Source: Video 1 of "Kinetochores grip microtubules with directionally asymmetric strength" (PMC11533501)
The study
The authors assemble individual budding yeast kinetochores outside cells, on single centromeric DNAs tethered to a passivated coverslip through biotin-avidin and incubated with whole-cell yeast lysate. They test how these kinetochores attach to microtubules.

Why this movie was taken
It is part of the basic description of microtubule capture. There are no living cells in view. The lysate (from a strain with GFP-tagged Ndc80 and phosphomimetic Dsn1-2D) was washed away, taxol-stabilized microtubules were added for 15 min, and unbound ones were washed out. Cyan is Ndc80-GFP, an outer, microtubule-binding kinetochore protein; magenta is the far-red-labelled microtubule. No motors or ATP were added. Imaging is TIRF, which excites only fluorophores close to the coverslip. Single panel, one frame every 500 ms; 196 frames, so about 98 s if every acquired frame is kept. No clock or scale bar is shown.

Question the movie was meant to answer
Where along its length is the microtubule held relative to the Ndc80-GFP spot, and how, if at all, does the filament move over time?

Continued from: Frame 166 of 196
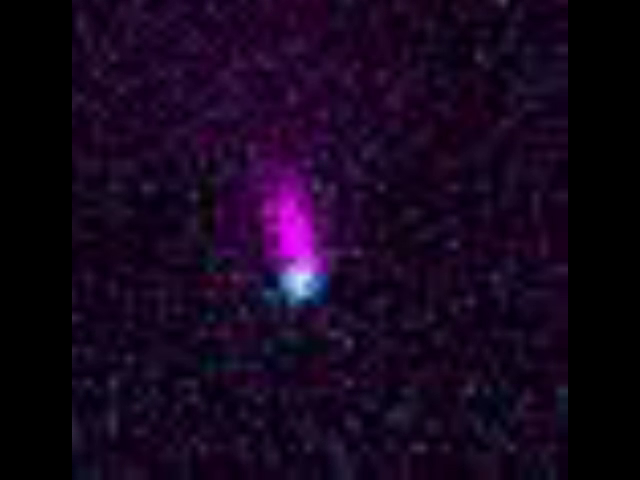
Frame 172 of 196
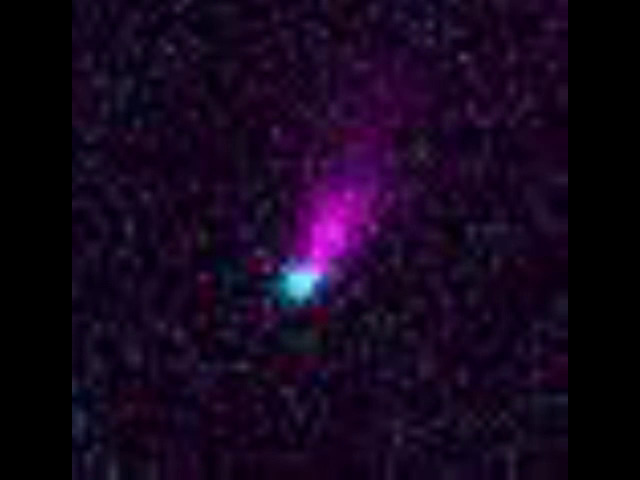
The kinetochore lets its microtubule hover at middling tilt and then swing to a new heading, with its base still at Ndc80-GFP. For the first 2 s the filament stays partly lifted: its bright segment shortens briefly, recovers, and drifts round by roughly 10-15°. In the last second it swings a further 25-30° the same way with no large change in bright length. This time turning dominates while tilt changes little, the reverse of the earlier near-pure tilt, so the link again seems loose in both directions. A slow drift followed by a fast swing needs no motor and is plausible for thermal motion.

The filament broadens away from Ndc80 during the swing, as expected if it sweeps about that point within each exposure. The faint distant patch is visible before the rod turns toward it, which again favours a separate filament, so the final outer haze may not all be this rod. No opposite arm appears, so a grip at or near one end remains favoured, with polarity unknown.

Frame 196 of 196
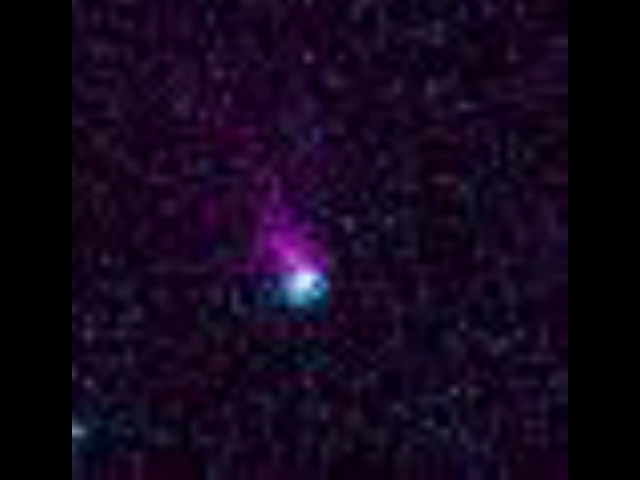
The kinetochore keeps its microtubule to the end of the movie, through one more long lift and a final swing. In the first 2 s the filament turns about 15-20° and stays fairly long and bright. By 4 s it is a faint stub beside Ndc80-GFP. It fades further until about 8 s and, apart from a weak blur over the spot near 10 s, stays dim until 11.5 s, as expected if the rod stands steeply with only its base in the evanescent field. Only in the last 0.5 s does a short rod reappear, leaning roughly 55° from its starting line. Recovery at the same spot again argues against release or bleaching.

Over about 98 s, no second arm has appeared through repeated near-flat dips and lifts. The best reading is a stable grip at or very near one end through a flexible link, with the rod pivoting thermally. This resembles the end-on geometry known in cells, but side binding close to the tip remains possible and the held end's polarity is unknown.

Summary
A yeast kinetochore, assembled from lysate on one tethered centromeric DNA, holds a taxol-stabilized microtubule throughout the roughly 98 s movie. In general, inner kinetochore proteins and MIND link the DNA to several Ndc80 complexes, whose heads bind the lattice. Here, Ndc80-GFP stays nearly fixed while the stiff filament pivots about it. For the first 50 s or so the microtubule is mostly a faint stub, probably because it stands steeply with only its base in the evanescent field; it dips at about 12 s and swings as a clear rod at 15-21 s, then after a long faint phase re-emerges on the opposite side from about 44 s. From about 53 to 88 s it repeatedly tips down on that side, extending to the edge of view near 62, 77 and 80.5 s and lifting between. It is a dim stub again at about 89.5-97 s, and a short rod leans on a new heading in the last frame (97.5 s). Rapid reversals without motors or ATP fit thermal motion rather than growth or transport. Continued holding through the dim spells is inferred from recovery at the same spot.

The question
The movie answers this partly. The microtubule is held at or very near one end, and it tilts and swings about Ndc80-GFP without obvious sliding or release. The best evidence is the long rod extending from only one side of Ndc80 in frames 112-113, 125-127, 143-144, 155 and 160-162: signal on the opposite side stays below about 5% of the arm's. In this study's companion movie of a side-bound filament, both arms are plainly visible when it lies flat. That filament swings too, so the single arm, rather than the pivoting, is what discriminates. Diffraction blur cannot separate true end-on binding from side binding within a few hundred nanometres of the tip. Polarity is unmarked, so the held end could be plus or minus.

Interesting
1. The clear rods point into two roughly opposite sectors, each about 60-70° wide: one at about 12-21 s, the other from about 44 s on. The change of side comes during a faint phase, with no rod seen at the headings between, so the filament probably tipped over the top. The sideways gaps may be chance, a preferred direction in the link, or residual flow. Confidence is low; one filament was sampled briefly. Many filaments could be tracked with flow reversed, and with different DNA tether lengths or stiffened Ndc80 to locate the hinge.

2. The microtubule is clearly extended in only about one frame in eight before 50 s but in about four in five at 50-88 s. This could be slow chance exploration, or a change in the linkage or binding geometry. I'm fairly sure of the shift, but not of its cause. Longer recordings with calibrated three-dimensional tracking would test it.

3. Ndc80-GFP fades by only about a fifth between the first and last seconds, but dips transiently: by about 40% at 78-80 s, and less deeply at about 60.5-62 s, recovering within a few seconds each time. Recovery argues against bleaching or loss of Ndc80 as the cause of the dips; GFP blinking or the kinetochore bobbing on its tether in the evanescent field are likelier. The grip persists throughout. Confidence in the dips is moderate and in their cause low. Separate-channel recordings with the tethered DNA labelled, and unoccupied kinetochores as controls, would test it.

